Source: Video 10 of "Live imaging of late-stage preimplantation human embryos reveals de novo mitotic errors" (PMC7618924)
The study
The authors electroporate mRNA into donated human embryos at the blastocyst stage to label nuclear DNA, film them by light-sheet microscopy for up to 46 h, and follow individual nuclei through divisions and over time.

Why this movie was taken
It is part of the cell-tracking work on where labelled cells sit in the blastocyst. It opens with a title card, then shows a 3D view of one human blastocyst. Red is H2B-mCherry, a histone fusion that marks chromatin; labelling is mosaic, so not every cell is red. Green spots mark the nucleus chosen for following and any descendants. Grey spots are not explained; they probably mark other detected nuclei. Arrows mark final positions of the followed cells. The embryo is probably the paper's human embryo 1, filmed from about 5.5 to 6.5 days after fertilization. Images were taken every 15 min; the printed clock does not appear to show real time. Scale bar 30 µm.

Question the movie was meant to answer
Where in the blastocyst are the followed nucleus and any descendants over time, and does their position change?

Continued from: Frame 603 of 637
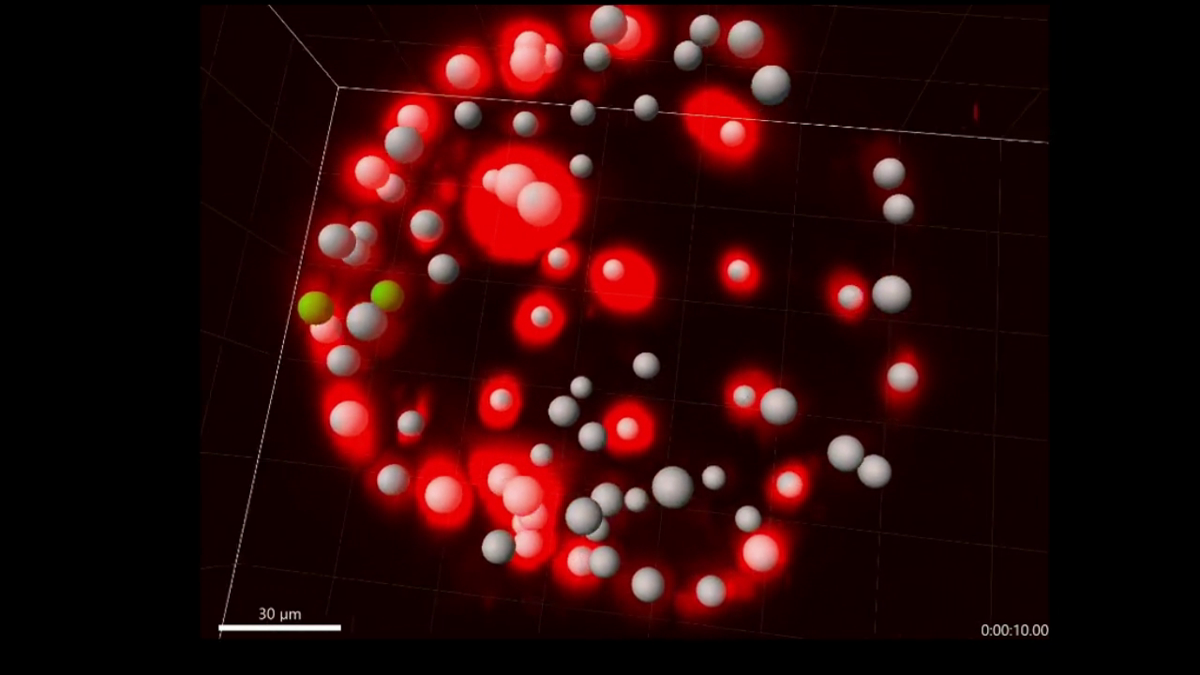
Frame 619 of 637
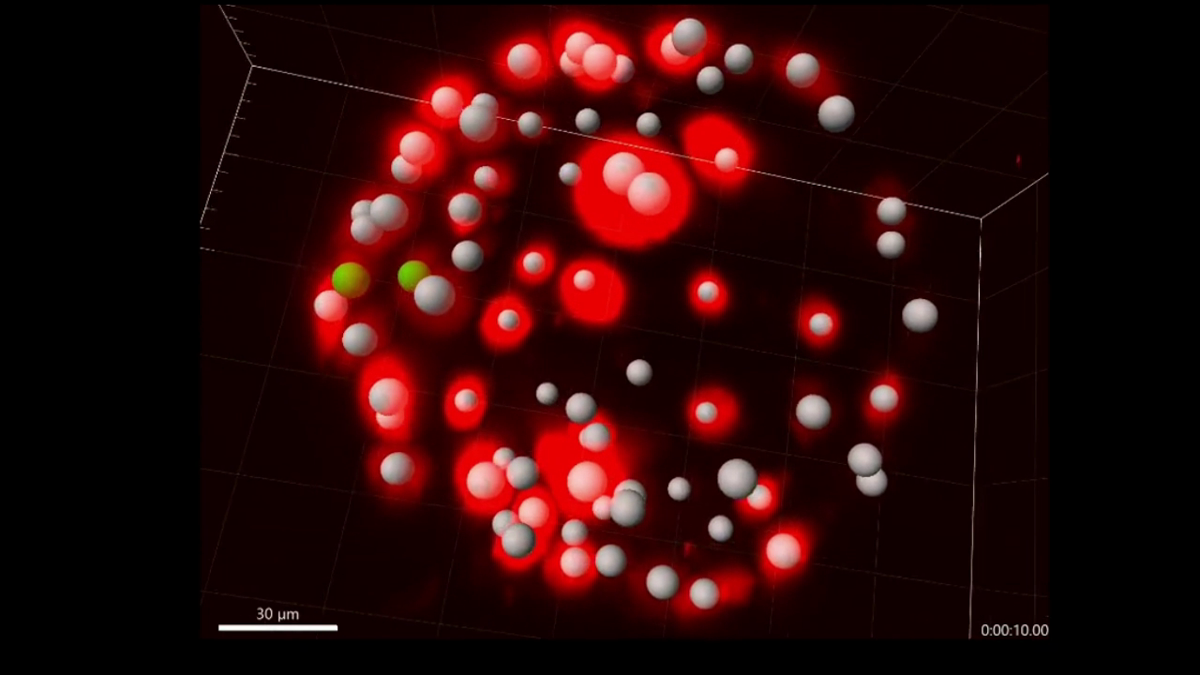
The embryo is still held at its last time point, so the sisters' gap narrowing from about 18 to 16 µm in projection is the view turning past profile, not the cells drawing together. The outer daughter sweeps furthest of her row, her sister about three-quarters as far and the third nucleus slightly less. This again fits one surface cell with two nuclei deeper. She leaves the limb for the near face, and a wall nucleus that barely moves in that direction becomes more peripheral. Being outermost was thus partly a matter of viewing angle, although her place in the wall still holds.

The near-wall nucleus that seemed to sit between the sisters crosses in front of the inner daughter, sweeping over twice as far as she does, so it did not separate them. Two nuclei within the strongest H2B-mCherry glow sweep together past almost stationary ones. They are close wall neighbours, possibly sisters themselves, rather than part of an internal mass. The inner daughter's lineage and any remaining outer contact stay unresolved.

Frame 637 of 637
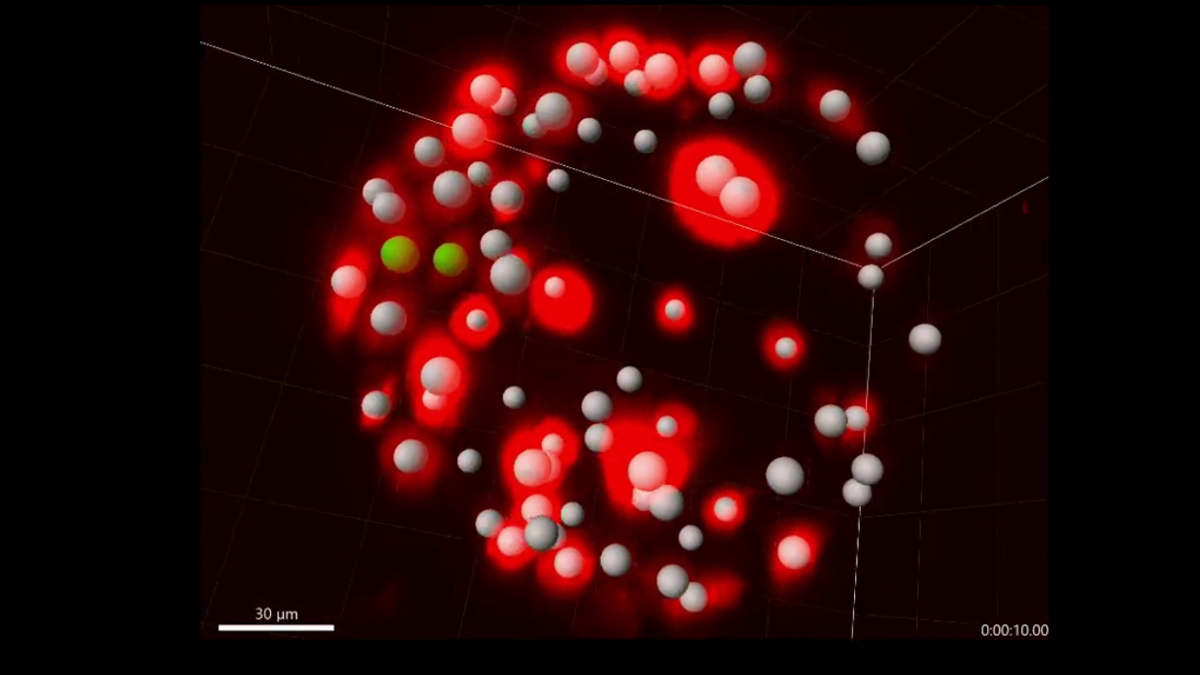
The embryo is still held at its last time point, so the sisters' narrowing from about 16 to 13 µm in projection is the view turning, not the cells coming together. The outer daughter again sweeps furthest of her row, her sister about 70% as far and the third nucleus about 60%. The near-wall nucleus that covered the inner daughter slides well clear, confirming that it only passed in front.

The movie therefore ends with one daughter in the surface layer and her sister about 18 µm away, some 14 µm beneath that layer. A peripheral cell probably divided along the wall, and one daughter then left it, through constriction or crowding, showing that some outer cells can still internalize this late. Joining the inner cell mass is one possible outcome, elimination another; the inner daughter's faint chromatin signal cannot distinguish them. The authors' lineage tree for human embryo 1 makes early elimination less likely: its one branch scored as inner, probably this cell, continues for about 6 h to the end of tracking without a death mark. Membrane, polarity and lineage markers would be needed to test loss of outer contact and change of fate.

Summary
The blastocyst's outer trophectoderm encloses a fluid-filled cavity and an inner cell mass, so a cell's depth bears on which lineage it may join. H2B-mCherry marks chromatin, so it shows position and division but not polarity, junctions or fate. After the title card (frame 1), the followed nucleus lay at the embryo's rim (frame 37). Its signal brightened and it was replaced by two daughters, which separated along the surface for two time points (frames 61-71). At the next, one had shifted inward by about 14 µm while the other stayed near the edge (frame 73), and she stayed inside for five time points (to frame 101). The embryo also widened by nearly 10%, probably as trophectoderm pumped fluid into the cavity. The live part has 11 time points, about 2.5 h if they are consecutive 15-minute images, which would put the inward step 15-30 minutes after the daughters appeared. From frame 139 to 637 the same last time point is held while the view turns around it: one fixed 3D arrangement of nuclei accounts for all those views and for frame 97. Changing sister gaps there reflect viewing angle.

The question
The movie answers most of this. The followed nucleus began at the periphery (frame 37) and gave two daughters, both first seen at the rim, that ended at different depths (frames 73-101). The turning views separate depth from overlap: the sisters nearly eclipse around frames 205 and 437, and lie 18-20 µm apart in profile (frames 353, 479-603). Combined, they give a separation of about 18 µm, along an axis about 20° from straight inward. The outer daughter lies in the layer of surface nuclei, with her sister about 14 µm beneath it, in an embryo about 70 µm in radius. Final positions and an inward change are therefore well supported. Less clear is the exact path, because the live portion is seen in projection and the step falls between two images. Loss of outer contact and entry into the inner cell mass are not shown.

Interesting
First, the daughters appeared side by side along the surface before one moved inward. This could mean internalization by constriction or crowding after division, rather than by spindle orientation. The authors' companion movies of human embryo 1, probably showing the same cell, agree: both daughters start at the edge, the "transient-outer" nucleus then stretches inward, and one time point later it is inside. I am fairly sure of the order, not the force. Imaging membrane, myosin and a polarity marker every few minutes would test it.

Second, the inner daughter is not alone at depth. A third nucleus lies about 15 µm from her and 10 µm deeper, and a second inner nucleus about 17 µm beneath the surface layer is close to both (frames 467-503). She may have joined a small internal group at the edge of the inner cell mass. In the companion lineage tree the one branch scored as inner, probably hers, lasts about 6 h to the end of tracking without a death mark, so prompt elimination looks less likely. Her depth is fairly certain, her lineage is not; staining the tracked embryo for NANOG, GATA4 and GATA3, with a cell-death marker, would test fate.

Third, some unfollowed wall nuclei sit in close pairs within one strong H2B-mCherry glow and sweep together (frames 479, 637). The companion images of embryo 1 show what is probably the largest such pair as two separate large nuclei, so a split detection is unlikely there. They could be sisters that stayed in the epithelium or one binucleate cell; backward tracking and a membrane label would distinguish these.

